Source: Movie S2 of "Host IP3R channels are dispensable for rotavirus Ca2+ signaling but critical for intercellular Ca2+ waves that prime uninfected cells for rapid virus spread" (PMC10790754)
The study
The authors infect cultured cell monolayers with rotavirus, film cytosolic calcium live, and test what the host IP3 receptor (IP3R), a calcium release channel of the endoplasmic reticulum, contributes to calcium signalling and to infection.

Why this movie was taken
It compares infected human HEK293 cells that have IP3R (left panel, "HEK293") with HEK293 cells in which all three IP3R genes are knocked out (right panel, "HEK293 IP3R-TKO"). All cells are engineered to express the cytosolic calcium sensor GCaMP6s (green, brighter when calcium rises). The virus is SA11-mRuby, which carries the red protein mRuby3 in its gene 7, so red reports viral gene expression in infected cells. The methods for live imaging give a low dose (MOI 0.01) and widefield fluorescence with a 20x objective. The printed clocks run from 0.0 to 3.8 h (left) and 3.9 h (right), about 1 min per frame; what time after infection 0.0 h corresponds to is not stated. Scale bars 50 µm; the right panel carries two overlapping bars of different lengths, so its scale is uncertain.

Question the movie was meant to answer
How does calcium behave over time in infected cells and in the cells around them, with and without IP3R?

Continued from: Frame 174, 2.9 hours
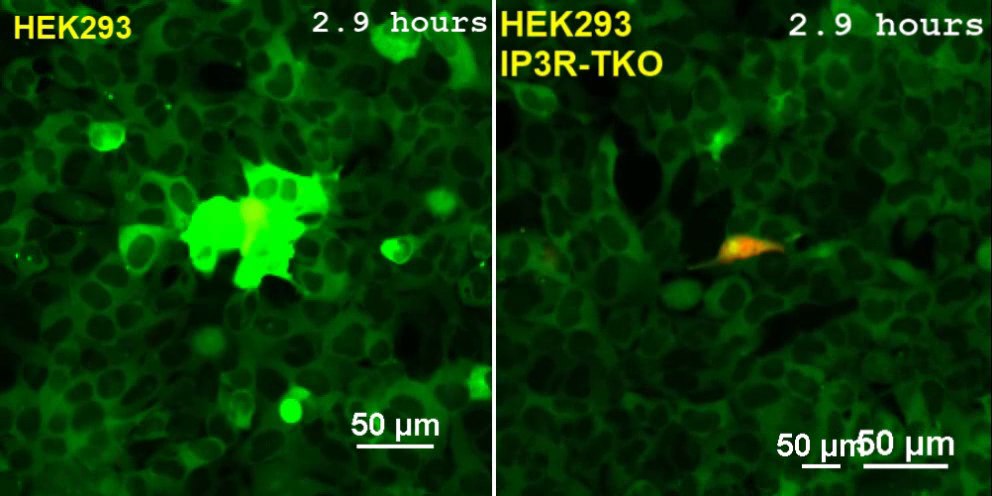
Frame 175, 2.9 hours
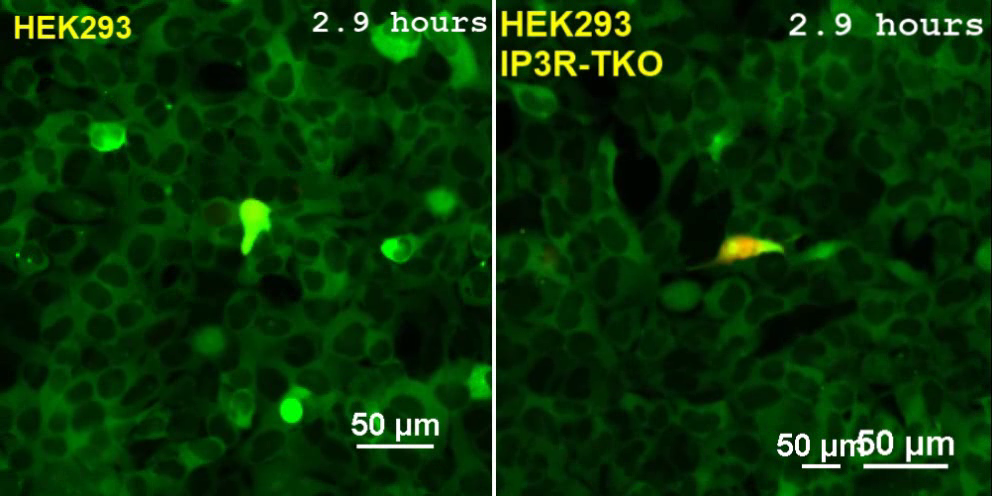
The neighbours have ended their large shared response together, while the infected cell with IP3R keeps its calcium high. Within about a minute the ring on both sides returns to near-resting GCaMP6s. The more weakly responding outer cells have recovered too, and no rise is seen farther out. This fits a brief, local trigger followed by fast pumping, with NSP4 leak and store-operated entry probably sustaining the infected cell.

The faintly mRuby3-positive neighbour recovers with the others instead of lagging as at 1.6 h, so any early infection has not yet given it a sustained plateau. Its mRuby3 shows mainly over the nucleus, as freely diffusing mRuby3 could while GCaMP6s is low there.

The knockout infected cell raises calcium modestly, most clearly toward one tip, and its elongated neighbour brightens too. Local coupling is possible, but their earlier out-of-phase rises argue against a fixed link, and no ring responds.

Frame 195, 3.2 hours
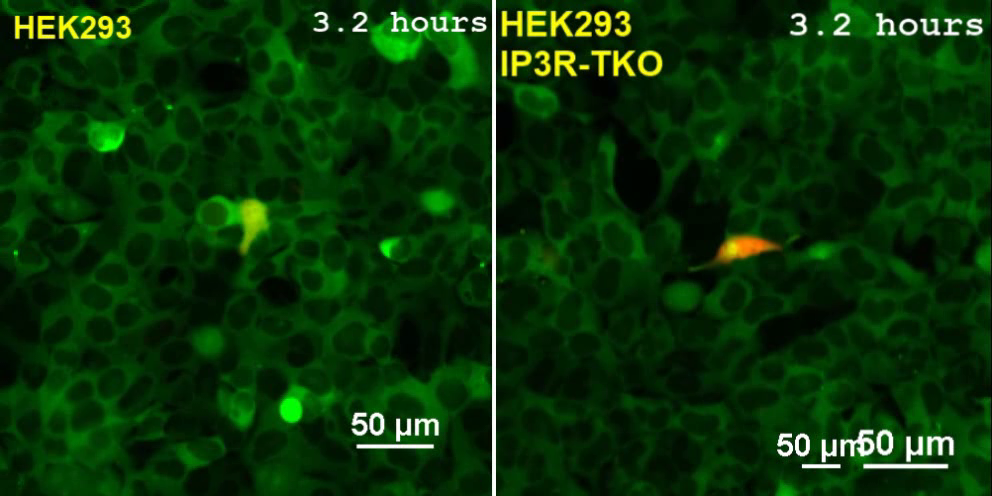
The infected cell with IP3R is breaking its sustained calcium rise into rapid cycles. It dips just after 2.9 h, recovers, falls low near 3.1 h so that mRuby3 dominates, then spikes twice by 3.2 h with lows between, and is now rising again. Calcium supply, plausibly NSP4 leak with store-operated entry, must alternately beat and lose to the pumps.

Its neighbours respond three times, always narrowly. Soon after 2.9 h, and again at the first spike near 3.1 h, only cells pressed against its body flare for one frame, while the faintly mRuby3-positive cell brightens little. Now that cell brightens moderately, with the part between it and the infected cell, as the infected cell's own signal climbs. Small ADP pulses, or stores incompletely refilled after the large response, could limit the spread. One separate cell about 70 µm away flashes from 3.0 h, with no visible link to the infected cell.

The knockout infected cell loses its tip signal within minutes and stays low to intermediate, so its lack of a responding ring is weak evidence. A separate mRuby3-negative cell brightens, then fades, independently.

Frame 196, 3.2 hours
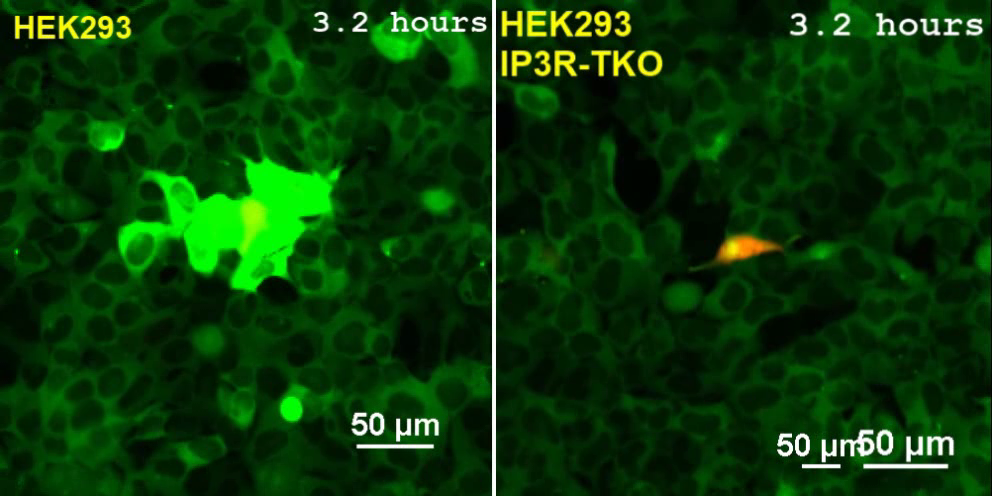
The infected cell with IP3R now sits within the largest shared calcium response yet, a patch roughly 150 µm across. Within about a minute of the narrow response, touching cells on both sides go from rest or a moderate rise to display-limiting GCaMP6s. My suggestion that incompletely refilled stores limited that response now looks weaker; a small trigger fits better, followed here by a larger one, probably ADP. The infected cell brightens too, though glow from its neighbours may contribute.

Two cells beyond the faintly mRuby3-positive cell also respond, less intensely, their nuclei still distinguishable. Diluted ADP could reach them, or responding cells could relay the signal. Because the faintly positive cell was already elevated, it may be a second source, an idea I had discounted. Some cells bordering the patch stay dim, consistent with individual thresholds for IP3R release.

The knockout infected cell stays low to intermediate and its neighbours are essentially unchanged, so relay without IP3R is again only weakly tested.

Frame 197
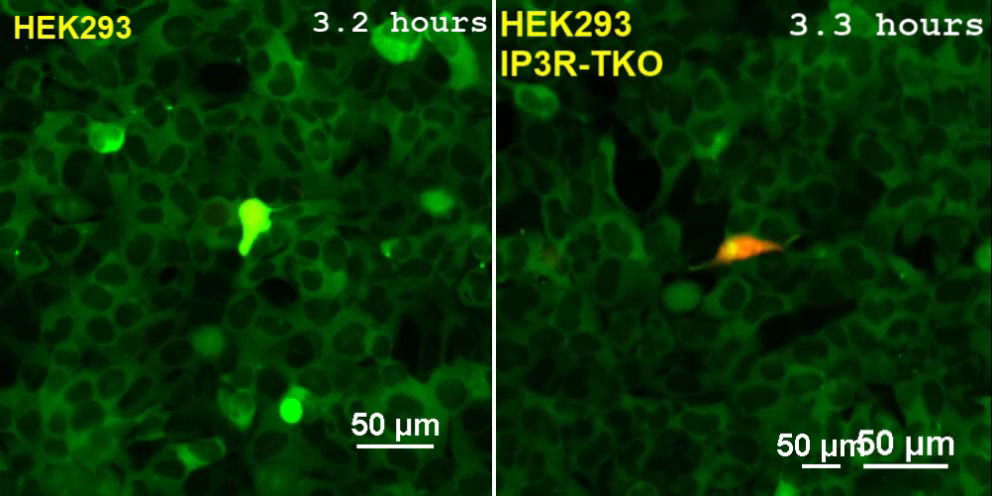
The neighbours have cleared even this largest calcium response within about a minute, while the infected cell with IP3R remains intensely bright. The touching cells and the outer pair are all back near rest, with dark nuclei visible again. Because the infected cell's GCaMP6s signal persists without them, glow from its neighbours cannot explain its brightness now. Its calcium is probably sustained by NSP4 leak and store-operated entry.

No cells farther out are bright, so any relay among responders appears to have died out rather than becoming a self-propagating wave, although a response shorter than a minute could be missed. This fits a locally diluted pulse, probably ADP. The faintly mRuby3-positive neighbour recovers too, with mRuby3 visible over its nucleus; it still has no sustained plateau, so its role as a second source remains unproven.

The knockout infected cell is essentially unchanged, while its elongated neighbour fades. No ring responds.

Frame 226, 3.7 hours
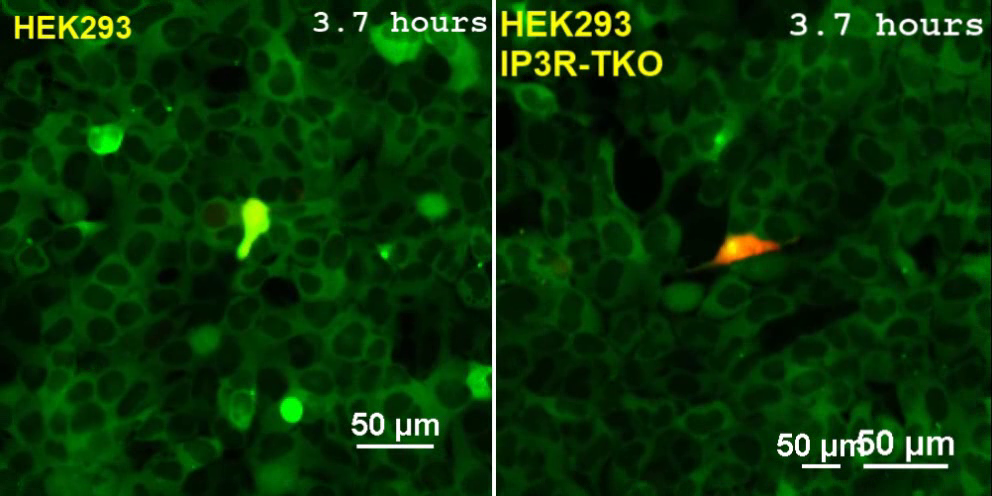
The infected cell with IP3R goes through repeated calcium cycles without another wide shared response. Its GCaMP6s is strong to 3.3 h, dips near 3.4 h, flares, falls low near 3.5 h so that mRuby3 dominates, is intense again a minute later, fluctuates near 3.6 h, falls low shortly before 3.7 h and is now intense. Pumps can therefore still clear calcium late in the movie, whenever NSP4 leak and store-operated entry slacken. At two of the flares nearby cells respond faintly: near 3.45 h cells beside the process brighten slightly for one frame, and near 3.5 h thin edges pressed against the body brighten. Small or subthreshold ADP pulses would fit, but scattered light could add to the edges. A separate cell about 70 µm away flashes near 3.6 h, and another at the field's edge flickers from 3.5 h, both probably independent.

The knockout infected cell rises moderately, mostly toward one end, near 3.4 h and declines by 3.5 h without a ring. A mRuby3-negative cell at its tip brightens modestly and intermittently from 3.3 h, then fades, leaving limited local coupling possible.

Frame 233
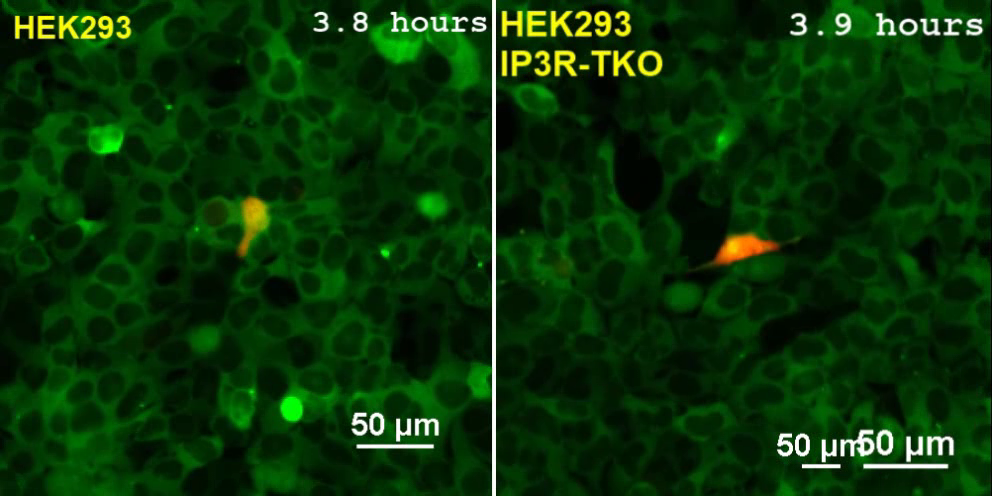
The infected cell with IP3R switches calcium on and off quickly at the end of the movie, and shares one last pulse with a neighbour. Its GCaMP6s falls from intense to low within one frame step, stays low for a few minutes, flares fully near 3.8 h and is falling again within about three minutes. This is a short spike rather than a plateau, so delivery through NSP4 leak, store-operated entry or IP3R stops while pumps remain effective. As the spike begins, the touching, faintly mRuby3-positive cell flares to near the display limit; it is at rest in the next frame, and other neighbours barely respond. A small ADP pulse reaching only its most sensitive neighbour would fit, as would direct coupling to that cell. In the last fall, part of the body dims before the process, so my suggestion that thin processes clear calcium first does not hold generally.

More than 100 µm away, mRuby3-negative cells flash beside a bright rounded cell, possibly a local signal it releases, unrelated to the infected cell. The cell at the field's edge keeps flickering.

The knockout infected cell stays low, and one cell under it brightens slightly. In this single pair, IP3R is dispensable for the infected cell's own rises, while repeated shared responses appear only with IP3R.

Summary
Rotavirus-infected cells turn calcium handling into repeated signals, which their neighbours share only in the monolayer with IP3R. The mRuby3-marked cell with IP3R cycled calcium throughout, from minute-long transients early on to long rises (about 1.5 to 2.0 h, 2.0 to 2.9 h, each with brief dips), then shorter cycles to the end. Several cells around it flared together at about 0.2, 0.5, 1.3, 1.5, 1.6, 2.3, 2.5, 2.8, 2.9 and 3.2 h, reaching roughly 150 µm across at the largest. Narrower responses, mostly one touching cell, came near 1.45, 2.15, 2.65 and 3.8 h. Nearly every shared flare filled a single frame, so neighbours rise and recover within about a minute, while from 1.5 h the infected cell usually stayed bright. That fits brief IP3R release in neighbours, probably triggered by pulses of ADP, against longer viral leak and calcium entry in the infected cell. The knockout infected cell fired from the start, was continuously raised at 0.7 to 0.9 h, held a long rise from about 1.6 h and flared at 2.3 and 2.5 h before settling lower. Its neighbours never flared as a ring. mRuby3 increased in both infected cells as viral expression progressed.

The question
For this pair, yes; the mechanism only partly. The infected cell raises calcium repeatedly with or without IP3R, so IP3R is not required for those rises. Cells around it flare repeatedly only with IP3R: the 1.6 h and 3.2 h frames show the ring bright on the left. On the right, 17 abrupt rises of the knockout infected cell, including those near 0.4, 0.8, 1.4 and 2.3 h, brought no measurable rise around it. The study's MA104 movies agree: an infected monolayer with IP3R showed repeated wide waves and its knockout none over 6 h, and added ADP lit almost every MA104 cell but not knockout cells. ADP acting on P2Y1 is the known relay in other rotavirus-infected cells (PMC7891116), and NSP4 and store-operated entry support infected-cell spikes (PMC6658527). This movie does not identify ADP, does not resolve direction of spread, and has one infected cell per genotype. It cannot show whether IP3R changes the amount or frequency of the infected cell's own signals.

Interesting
1. High calcium in the infected cell did not reliably trigger neighbours: during the 1.6 to 2.0 h plateau only cells pressed against it flared, once, and response size varied widely at similar infected-cell brightness. A separate, intermittent and graded trigger could set timing and reach. Moderately sure, because display saturation hides peaks; faster imaging with an extracellular ADP sensor, apyrase, P2Y1 antagonists or gap-junction blockers would test it.

2. A touching neighbour gained mRuby3 over its nucleus, visible by 2.0 h and about five times its starting signal by 3.8 h, while cells equally close on the other side gained none. It joined most shared responses, and sometimes was nearly the only responder. Because reporter expression takes time after entry, it was probably infected before most of those responses; whether that made it more responsive is open. Fairly sure of the mRuby3, unsure of any link. Longer tracking of responders and non-responders, with and without P2Y1 block and with neutralising antibody, would help.

3. mRuby3-negative knockout cells still had transients, including the elongated neighbour, bright at 1.5 h, and an adjacent cell that flashed once near 1.9 h. Influx or ryanodine receptors could supply them, or undetected infection. Moderately sure they are calcium signals; uninfected knockout controls, calcium removal, Orai and ryanodine-receptor inhibitors, and a calcium-insensitive reference dye would distinguish these.

